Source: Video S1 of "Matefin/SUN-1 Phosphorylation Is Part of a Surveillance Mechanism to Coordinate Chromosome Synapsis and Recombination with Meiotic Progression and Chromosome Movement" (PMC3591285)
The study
The authors replace SUN-1 with GFP-tagged versions, either wild type or with its phosphorylation sites mutated, and ask what phosphorylation of SUN-1 does during meiotic prophase I. SUN-1 sits in the inner nuclear envelope and is part of the bridge that connects chromosome ends inside the nucleus to the cytoskeleton outside. In the gonad, nuclei are arranged in order of meiotic stage.

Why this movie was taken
It is the wild-type reference for a matching movie of a mutant whose SUN-1 cannot be phosphorylated. It shows part of a living hermaphrodite gonad, described as transition zone (leptotene/zygotene) nuclei. The worms lack the endogenous sun-1 gene (ok1282 deletion) and carry a single-copy wild-type sun-1::GFP transgene (label: sun-1(wt)::gfp). Single panel, greyscale; the only signal is SUN-1::GFP. The recording is a 2D plot of time-lapse images, one frame every 5 s for 3 min. No clock or scale bar is seen in the first and last frames.

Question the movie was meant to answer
How is SUN-1::GFP distributed in these nuclei, and does its distribution change over the 3 minutes?

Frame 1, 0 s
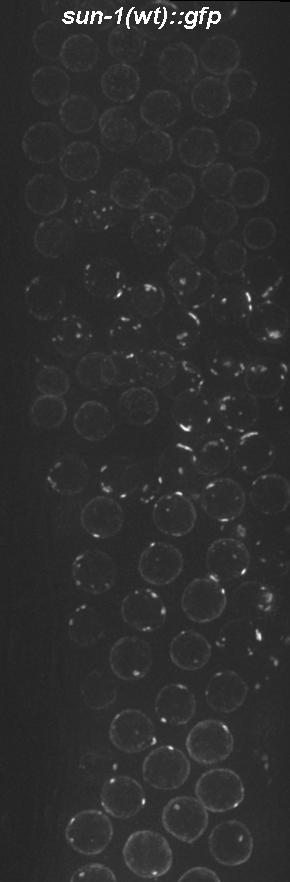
SUN-1 spans the inner nuclear membrane of each germ cell and binds the KASH protein ZYG-12 in the outer membrane. From other work, this bridge couples chromosome ends, held at the envelope by their pairing centres, to dynein and microtubules in the cytoplasm. As meiosis begins, the kinases CHK-2 and PLK-2 help trigger SUN-1 phosphorylation, and SUN-1 gathers at the attached ends [PMC6823321]. Dynein-driven movement of these ends is thought to help homologues find and test one another before synapsis. This wild-type gonad sets the reference for how SUN-1 moves when it can be phosphorylated.

The frame captures more than the transition zone. At one end, probably distal, nuclei carry SUN-1::GFP as a faint, even rim, as expected before meiotic entry. In the middle, many nuclei have concentrated SUN-1 into bright foci and elongated, curved patches along the envelope, leaving little signal elsewhere on the rim; this fits leptotene/zygotene, with patches probably marking several chromosome ends grouped together [PMC2991264]. A few neighbours there still have even rims, so entry is not strictly synchronous by position. Farther along, larger nuclei combine a clear rim with fewer foci, probably early pachytene. Exit looks uneven too, because along one side of the gonad a few nuclei at this level still have weak rims and clustered SUN-1, like the transition zone. Whether the foci travel or merge cannot be read from one frame.

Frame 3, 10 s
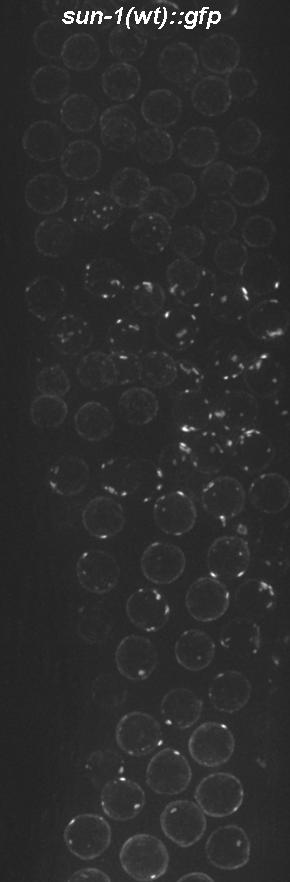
Chromosome ends in the leptotene/zygotene nuclei are being shuffled along the nuclear envelope within seconds, as the SUN-1 that marks them shows. In one nucleus, a curved SUN-1 patch separates into two foci by 5 s, which together hold nearly the patch's signal, and one moves still farther away by 10 s, covering roughly two-thirds of a nuclear diameter in all. In another, two neighbouring accumulations become a single broad patch by 5 s and remain together at 10 s, though overlap in a 2D view could mimic joining. A third patch compacts, then stretches out again. Because patches move relative to others in the same nucleus, whole-nucleus rotation or gonad drift cannot explain this; probably dynein pulls on separate SUN-1/ZYG-12 assemblies.

Neighbouring nuclei with even rims barely change, and in the larger, probably early pachytene nuclei, most foci shift only slightly. Mobility therefore appears greatest where SUN-1 is most strongly aggregated.

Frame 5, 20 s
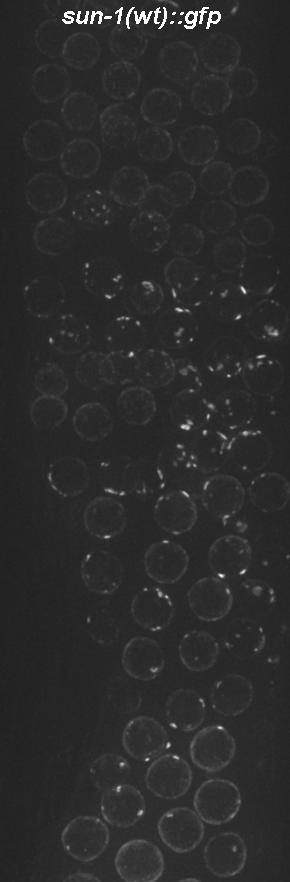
Dynein-driven sorting of chromosome ends probably continues in the leptotene/zygotene nuclei, with SUN-1 groupings forming and breaking up within seconds. In one nucleus, two SUN-1 foci stay well apart along the envelope until 15 s, then sit almost touching at 20 s, while a broad patch and two small foci in the same nucleus hold their places. In a neighbour, a patch opens into a row of separate foci. Elsewhere a patch shifts about a third of a nuclear diameter by 15 s, then stays, so movement comes in bursts rather than as steady drift. Reversible contact of this kind would let ends meet several partners, though the label cannot show which chromosomes meet or whether they pair.

One nucleus with a clear rim also resolves its patches into a chain of foci, so regrouping can continue after the rim becomes distinct. In other work, aggregate dynamics did not slow across the transition zone [PMC2991264], so slowing probably belongs to the exit from it. Most rimmed nuclei beyond it, and the even-rimmed ones, barely change.

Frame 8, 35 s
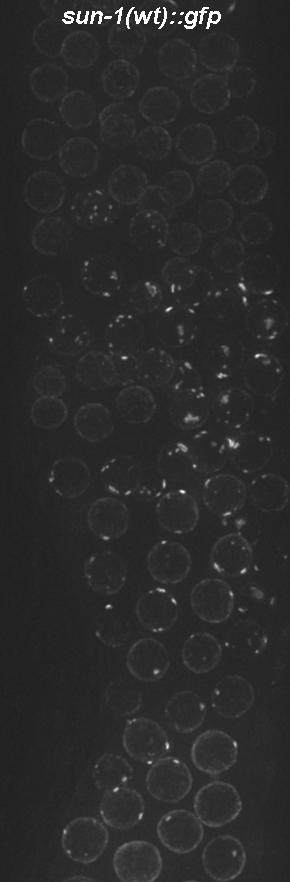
Chromosome ends in the leptotene/zygotene nuclei keep regrouping, and here gathering is easier to see than splitting. In one nucleus, scattered SUN-1 foci line up as a row by 25 s, fuse into a short patch with one separate focus by 30 s, and form a single compact cluster by 35 s. A neighbour's separate foci likewise join into a curved patch. Dispersal goes on alongside: in another nucleus, two adjoining patches come apart by 35 s. One large patch holds its place at the envelope while its outline changes, so ends can probably shift within a group without the whole group travelling.

The rimmed nucleus whose patches had opened into a chain draws them back into short bars by 30 s, so that opening was reversible and did not by itself mark progression. At the meiotic-entry border, a nucleus with many small foci keeps them dispersed, perhaps an earlier stage before grouping. Even-rimmed and most early pachytene nuclei still barely change.

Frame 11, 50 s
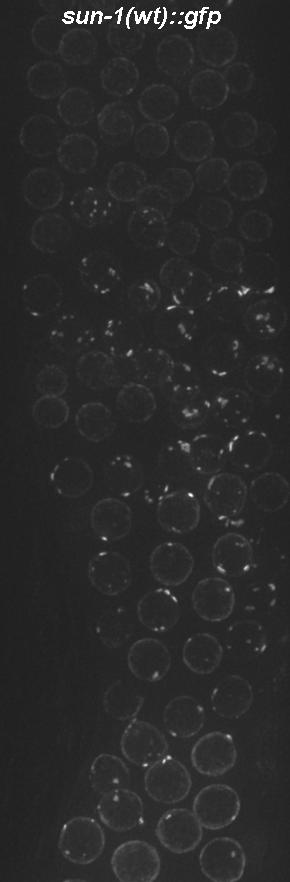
Ends in the leptotene/zygotene nuclei can part and regroup within 15 s, and one nucleus shows the whole cycle. Its broad SUN-1 patch begins to split at 40 s, forms two clearly separate accumulations by 45 s, and is a single curved patch again at 50 s. Nearby, a compact bar stretches along the envelope by 45 s and breaks into two short bars by 50 s, while a bright patch in another nucleus loosens into several pieces and stays loose. Gathering continues too: foci spread around one rim collect on one side by 45–50 s. Such quick reversal suggests weak links between ends, opposed by dynein pulling in different directions, so poorly matched partners could be released; this is a guess, since chromosome identity is unlabelled.

The many-foci nucleus at meiotic entry stays dispersed. In one early pachytene nucleus a lone SUN-1 focus slides about a quarter diameter along the rim, so these ends still move, but mostly singly and less often.

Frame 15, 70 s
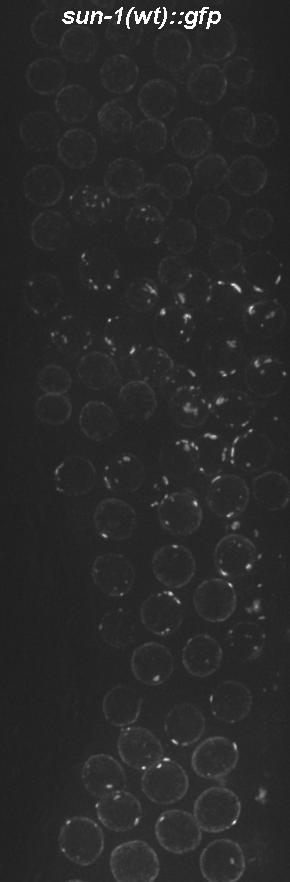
The leptotene/zygotene nuclei go on repeating these join-and-part cycles, so their chromosome ends have not settled into lasting groups. One nucleus, viewed onto its envelope surface, splits its curved SUN-1 patch into two by 55 s, holds them apart at 60 s and rejoins them by 65 s. The two short bars that had just separated in a neighbouring nucleus merge by 55 s, shrink to a compact, bright focus at 60 s, then spread into several pieces by 65–70 s. Brightening on compaction suits existing SUN-1 being packed together rather than new protein arriving, although a bar turning end-on could look similar. Pieces that part and soon rejoin may still be loosely tethered, perhaps through chromatin or microtubules, or may simply meet again by chance.

Elsewhere, scattered foci gather into a cluster by 70 s with two left trailing. The many-foci nucleus at meiotic entry stays dispersed, and most even-rimmed and early pachytene nuclei change little, so vigorous regrouping remains concentrated in the leptotene/zygotene nuclei.

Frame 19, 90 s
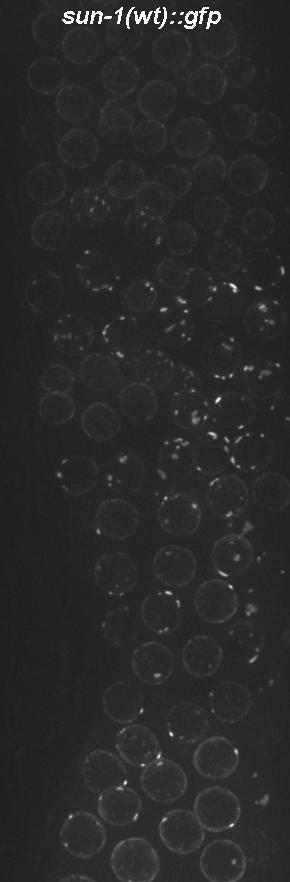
SUN-1 groups in the leptotene/zygotene nuclei are now being both carried along the envelope and packed together, so transport and clustering can happen in one group. In one nucleus, a broad patch seen face-on at 70 s stretches toward the nuclear edge by 75 s, reaches it with pieces trailing by 80 s, and draws into a compact cluster by 85–90 s. The trailing pieces suggest loosely linked ends following a pulled leader, probably through dynein. A neighbour's broad patch narrows to a bright bar, though turning edge-on could contribute.

Another bar slides about a third of a nuclear diameter around its rim, mostly between 80 and 90 s. Elsewhere, a cluster parts by 75 s, rejoins by 80 s and separates again by 90 s, while two small foci in the same nucleus hardly move, so forces act locally, not on the whole envelope.

The many-foci nucleus at meiotic entry remains dispersed; even-rimmed and most early pachytene nuclei change little.

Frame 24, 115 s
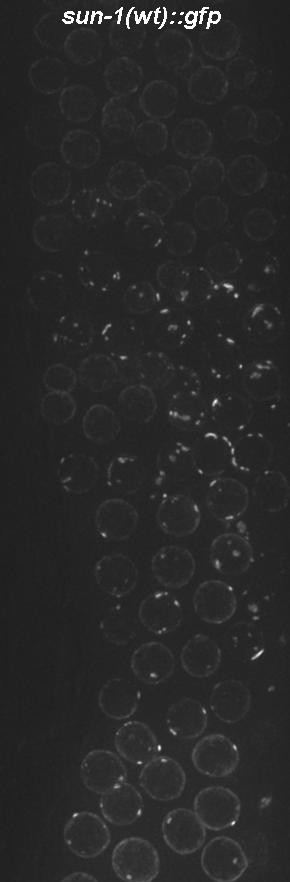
Pulling on chromosome ends in the leptotene/zygotene nuclei now shows itself as SUN-1 groups mixing, stretching and breaking. In one nucleus, a face-on patch tilts by 100 s and becomes a long streak by 105 s, just as a bar at the rim comes apart and moves inward beside it. The streak gains signal while the total for both groups hardly changes, so part of the bar probably joined it. Together they form an arc of foci by 110 s and draw into two bars by 115 s. Linked ends pulled unequally, probably by dynein, would stretch this way, though a patch spreading across the visible face could look similar.

In a neighbour, a row of three foci breaks as one slides about two-fifths of a nuclear diameter along the rim between 100 and 110 s, while a diffuse patch in the same nucleus tightens into a bar. Below, a broad patch extends toward two small foci and lines up beside them.

Beside the early pachytene nuclei, one nucleus keeps a weak rim and clustered SUN-1, so it still resembles the transition zone. Its existing bar brightens abruptly by 110 s, either because more SUN-1 joined it or because it turned edge-on. The many-foci nucleus at entry stays dispersed, and even-rimmed nuclei barely change.

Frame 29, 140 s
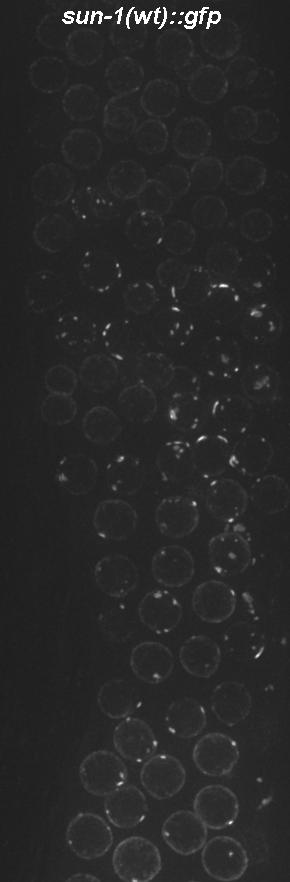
Force on the ends in the leptotene/zygotene nuclei arrives in sudden bursts, and the clearest run so far occurs here. One nucleus keeps a SUN-1 bar at its edge until 125 s, then carries it nearly half a nuclear diameter onto the visible face by 130 s, where it stops. Foci at the opposite edge barely move, so the nucleus did not roll; dynein probably engaged this one group. The patch's later dimness partly reflects its face-on view, not necessarily SUN-1 loss.

A neighbour's patch stretches at 125 s, packs into one focus at 130 s, then loosens and splits in two by 140 s. Another opens its patches into a ring of foci at 130 s and rejoins them by 140 s. A third draws a long arc into a compact cluster on one side between 125 and 135 s. Grouping therefore remains reversible after two minutes, while even-rimmed and most early pachytene nuclei change little.

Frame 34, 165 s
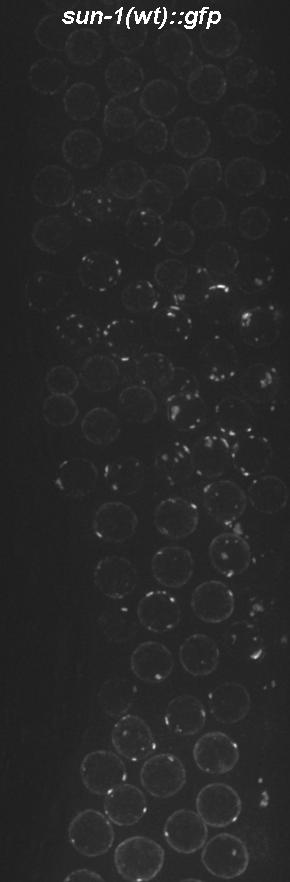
Dynein probably carries whole groups of chromosome ends around the envelope in this interval, and the groups deform as they go. In one leptotene/zygotene nucleus, a compact SUN-1 bar stays at one side until 150 s, stretches into a long arc by 155 s, and lies about a quarter of the circumference away by 160 s, breaking into foci by 165 s. That is the order expected if the leading ends are pulled while the rest lag.

In a neighbour, a face-on patch is drawn into a band by 150–155 s and recoils into a cluster by 160 s, so stretching need not end in separation. Another nucleus moves a diffuse patch toward a few small foci, where by 155 s it resolves into foci beside them, so ends can join a new group after travelling.

One large patch keeps its position throughout, so not all groups are engaged at once. The many-foci entry nucleus stays dispersed; even-rimmed and most early pachytene nuclei change little.

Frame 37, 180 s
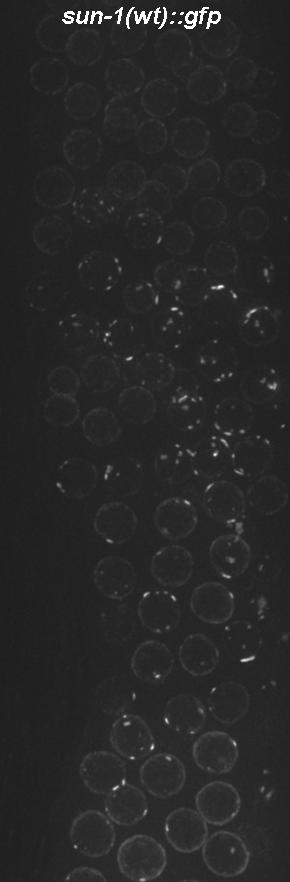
Chromosome ends in the leptotene/zygotene nuclei are still being exchanged between groups as the recording ends. In one nucleus, a broad face-on SUN-1 patch holds until 170 s, breaks into a streak by 175 s, and by 180 s most of it forms a bright bar among foci on another side. Two foci at the opposite edge stay put, so the group was moved locally, probably by dynein, rather than by nuclear rolling. In another, a row of foci loses two members, which move onto the visible face while three remain. A neighbour draws its clump into a long arc along the rim, leaving pieces behind.

Beside the early pachytene nuclei, the one that still resembles the transition zone swings its bright bar about a fifth of a nuclear diameter along the envelope between 175 and 180 s, while most early pachytene and even-rimmed nuclei change little. Over three minutes, wild-type SUN-1 groups show no lasting trend toward merging or dispersal, which suggests a sustained search-like state. Whether this requires phosphorylation needs the mutant movie.

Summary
SUN-1 in the inner nuclear membrane, with ZYG-12 in the outer, forms the bridge known from other work to link chromosome ends to dynein and microtubules. At 0 s the gonad already shows an ordered pattern. Probably premeiotic nuclei carry SUN-1 as a faint, even rim, leptotene/zygotene nuclei concentrate it into foci and patches, and larger, probably early pachytene nuclei combine a clear rim with fewer foci. Along one side, a few nuclei at the early pachytene level keep the weak-rimmed, clustered pattern and remain mobile. Over three minutes, the leptotene/zygotene nuclei repeatedly regroup their SUN-1. One patch splits and separates within 0–10 s; scattered foci gather into a cluster by 35 s; another patch splits and rejoins between 40 and 50 s. Groups also travel: they mix and stretch at 95–115 s, stretch again at 150–165 s, and one crosses about half a nuclear diameter at 125–130 s. Other foci in some of these nuclei hold still, so forces probably act on separate groups. Regrouping continues at 180 s without a lasting trend. Most rimmed nuclei change little.

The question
In leptotene/zygotene nuclei, wild-type SUN-1::GFP lies in foci and patches along the envelope, with little signal between them, and this distribution changes throughout the three minutes. Foci slide, join, stretch and separate within 5–15 s, while the aggregated state itself persists: the number of aggregates shows no trend once fading of the signal is allowed for. In other work, most contacts between such aggregates likewise lasted under a minute [PMC2991264]. The 0, 35, 70, 140 and 180 s frames show different arrangements in the same nuclei; 40–50 s and 125–130 s show the process best. The movie answers the question clearly in qualitative terms. It is only partial on detail: in a 2D view, overlap can mimic joining, and fast steps fall between frames. It cannot show chromosome identity, pairing or the role of phosphorylation.

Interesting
First, several nuclei keep even rims beside, and even beyond, nuclei with aggregated SUN-1, from 0 to 180 s. They may enter meiosis late or lack active CHK-2/PLK-2. I am confident of the pattern, not of the cause; staining for phospho-SUN-1, the axis protein HTP-3 and replication (EdU) would test it.

Second, one nucleus at meiotic entry holds many small, dispersed foci throughout, and they shift only about half as far per frame as foci in the aggregated nuclei. SUN-1 may gather at individual ends before these are grouped or strongly pulled. This rests on one nucleus, so confidence is low; longer 3D imaging with a labelled pairing-centre protein such as ZIM-3 or HIM-8 would show whether grouping follows.

Third, groups move in bursts while neighbouring foci in the same nucleus stay still. Dynein may engage each group intermittently. The local bursts are fairly certain, the mechanism is not; fast 3D imaging of SUN-1 with tagged dynein, plus acute dynein or microtubule disruption, would test it.

